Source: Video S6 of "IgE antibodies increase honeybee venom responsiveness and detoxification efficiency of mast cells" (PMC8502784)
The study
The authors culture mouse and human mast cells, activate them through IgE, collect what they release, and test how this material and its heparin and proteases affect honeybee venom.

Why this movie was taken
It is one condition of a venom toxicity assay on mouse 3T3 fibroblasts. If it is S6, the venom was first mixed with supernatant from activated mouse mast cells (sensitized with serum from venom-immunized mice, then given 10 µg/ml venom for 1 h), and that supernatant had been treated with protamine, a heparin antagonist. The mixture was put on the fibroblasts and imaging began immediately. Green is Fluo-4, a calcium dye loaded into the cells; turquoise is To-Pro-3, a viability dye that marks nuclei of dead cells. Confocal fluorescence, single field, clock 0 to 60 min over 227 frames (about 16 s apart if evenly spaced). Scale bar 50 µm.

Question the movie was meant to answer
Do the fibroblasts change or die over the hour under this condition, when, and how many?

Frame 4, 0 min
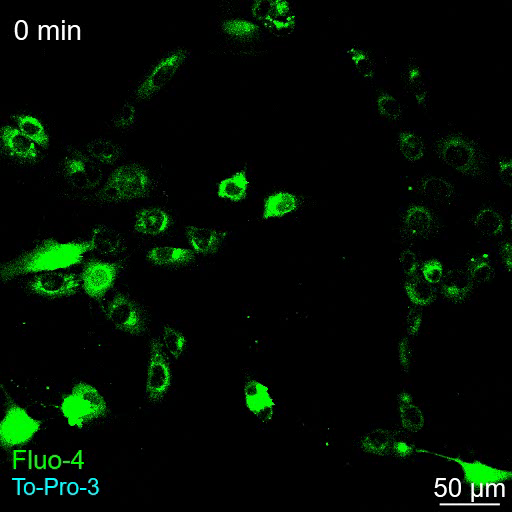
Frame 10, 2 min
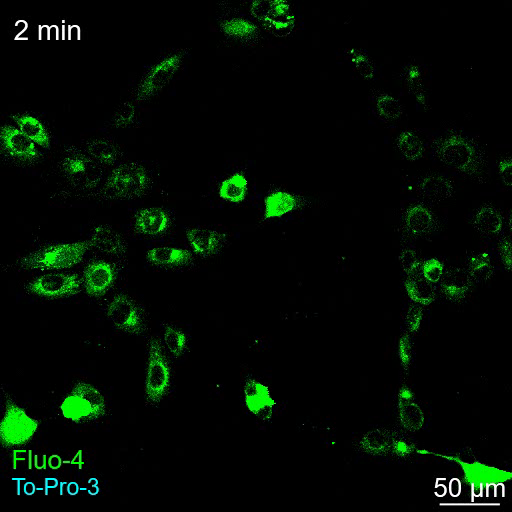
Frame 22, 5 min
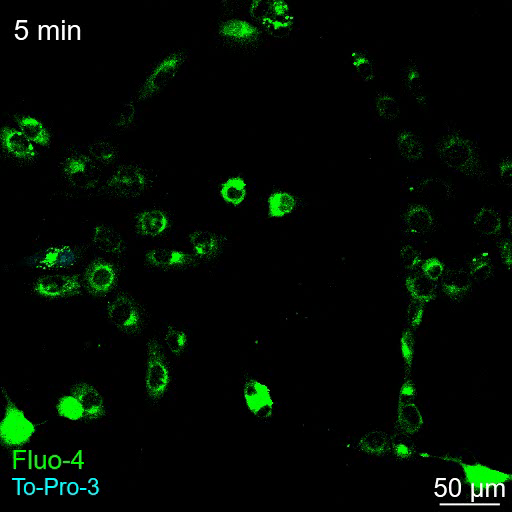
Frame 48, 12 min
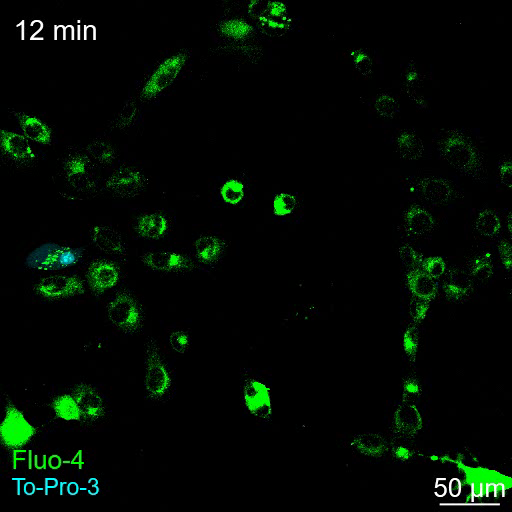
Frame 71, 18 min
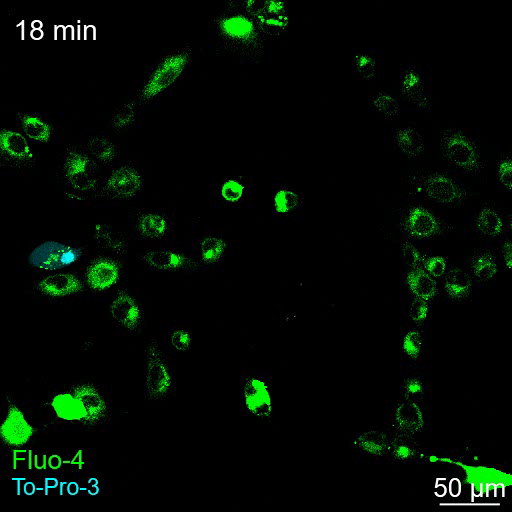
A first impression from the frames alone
Two very different rates of To-Pro-3 entry suggest small persistent leaks in one cell and abrupt rupture in another. Seen: nuclear To-Pro-3 in the first dead cell is barely detectable at 2 min and still building at 12-18 min, with dye also throughout its cytoplasm. In the far-group cell the nucleus is faint at about 19 min and intense and compact by frame 78 (20 min), with no comparable cytoplasmic stain. Inference: the first cell may have few or small lesions (melittin pores, partial repair) while the second loses its membrane at once. The notes count both as the same event. A yes/no dead-cell count would miss this difference in lesion size, which could matter for comparing venom treatments.

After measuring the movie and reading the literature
Some venom-hit cells leak slowly, swell, then empty
In this bee-venom movie one fibroblast takes up the death dye over minutes, swells into a dye-filled sac and empties half an hour later while another fills in under a minute, but the 15 deaths measured form one continuous range of speeds rather than two kinds.

Lesion size was not tested: no sized dyes, volume measurement or purified toxins are available. What follows separates what is seen from what is inferred.

Bee venom opens fibroblast membranes and To-Pro-3 lights up exposed nuclei. The first reader saw one slow and one fast nucleus. That is real: 20-80% rise takes 6.0 min in one cell and 27 s in the other, and the difference holds below display saturation (4.9 min v 19 s). Their final nuclear sizes are alike, so compactness is not a difference.

These two cells are the ends of a range. Among 15 retained deaths, 4 take 10 frames or more, and one group fits better than two. The same holds in sm10 and sm9, so in 3 of 4 movies with deaths; sm12 favours two, with its early deaths truncated. An earlier fit in sm13, before cleaning, scored three groups best. Two distinct kinds of death are not supported, though small numbers cannot exclude them.

The slow cell has a later history. Fluo-4 surges and falls first. A sharp-edged, dye-filled body then persists to frame 131, about 35 min, and drains with a 3.3 min time constant while its nucleus and the other dead nucleus stay bright. I checked four such cells in 3 of 5 movies. They rank slowest of 15, slowest of 28 and seventh of 22; the fourth has no valid track. Two of the four empty within minutes, one fades gradually and one stays full. Many slow nuclei have no balloon, and stained area does not predict speed.

The likeliest account, inferred, is a modest leak that lets small molecules pass, traps large ones, draws in water and later widens. Retained cytoplasm binding the dye could slow the nucleus equally well. Neither repair nor abrupt total rupture is shown.

The movie is misidentified: it is the bottom row of Figure 6A, human mast-cell supernatant plus protease inhibitor, Video S11. The paper plots averages and dead-cell fractions, not individual rates. Figure S4B shows similar stained bodies with venom plus inhibitor and no supernatant, uncommented. Inhibitor fields show them in 3 of 3, protamine in 1 of 2, venom alone in 0 of 2: a lead from single fields, not a result.

Swelling, then rupture, of permeabilized cells is established, and leak and rupture are separable. What remains is a bee-venom instance, and a caution that thresholded dead-cell counts merge leaky with emptied cells.

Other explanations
1. Two separate kinds of death, small leak v abrupt rupture: ~10%. For: 13-fold A/B difference; sm12 favours two groups (BIC 76.9 one, 71.9 two), although its early deaths are truncated; before deduplication an unregularized fit in sm13 gave its lowest BIC to three groups (35.1 v 41.0). Against: with duplicates and edge cells removed and regularized fits, 3 of 4 movies with deaths favour one group (sm13 36.1 v 42.1, sm10 98.2 v 103.4, sm9 93.4 v 97.1). Small n. B's green granules outlast dye entry by ~2 min, so abrupt total rupture is not shown.
2. Dye sink: retained cytoplasm binds entering dye and slows the nucleus with no difference in lesion size: ~25%. For: A's cytosol is bright and still filling after the nucleus nears saturation. Against: slow sm9 nuclei without visible cytoplasmic stain. Not separable here.
3. Focus, drift or display: ~5%. The difference persists below saturation (~15-fold) and nucleus B does not dim when A empties. Focus cannot be excluded for outlines.
4. Membrane repair in A: not supported; dye rises to saturation. Its round neighbour surged at frames 4-5, recovered and stayed dye-negative, which fits repair or a calcium response.

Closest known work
Nearest, opened in passages: PMC3720895. Electrically permeabilized U937 cells swell because large solutes are trapped, then rupture and shrink almost to the nucleus. Same sequence; trigger and cell type differ. Left as new: an instance of it with bee venom on 3T3 fibroblasts (4 checked cells) and the per-cell range of dye-entry speeds.
PMC12547243 (opened, passages): NINJ1-deficient cells stay ballooned, retaining large proteins; leak and rupture are separate steps. Not venom.
PMC12415194 (opened, passages): graded and all-or-none peptide leakage are a continuum, shifted by lysophospholipid. Model membranes, piscidin.
PMC6024578 (opened, passages): pore-forming toxins, colloid-osmotic lysis and repair.
PMC6658469, PMC5571175 (abstracts only): multi-stage melittin action in model membranes; melittin on red cells.
PMC6980413 (abstract only): diffuse dead-cell shapes with trypan blue.
No single-cell dye-entry distribution for bee venom on fibroblasts turned up in nine searches.

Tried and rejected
Display saturation as the cause: rejected below clipping. Compact nucleus as a mark: rejected. Later death means faster entry: no trend in sm13, sm10, sm9; rho -0.52, p 0.006 in sm12, truncated. Stained area as a predictor: not significant in 4 of 4 movies.
Third automatic 'balloon' in sm12 (x~40, y~426): rejected by eye; irregular patchy stain beside cells that are dye-positive from frame 1. 
Detector robustness, five settings: sm13 1,1,1,1,2; sm9 1,1,1,2,7; sm12 3,3,5,4,7; sm10 and sm11 always 0. Its counts are therefore regions, not cells, and loose settings inflate sm9 and sm12.
My first version called sm9's two slowest tracks separate; they are one cell and are now merged. Most automatic tracks outside sm13 were not checked by eye.

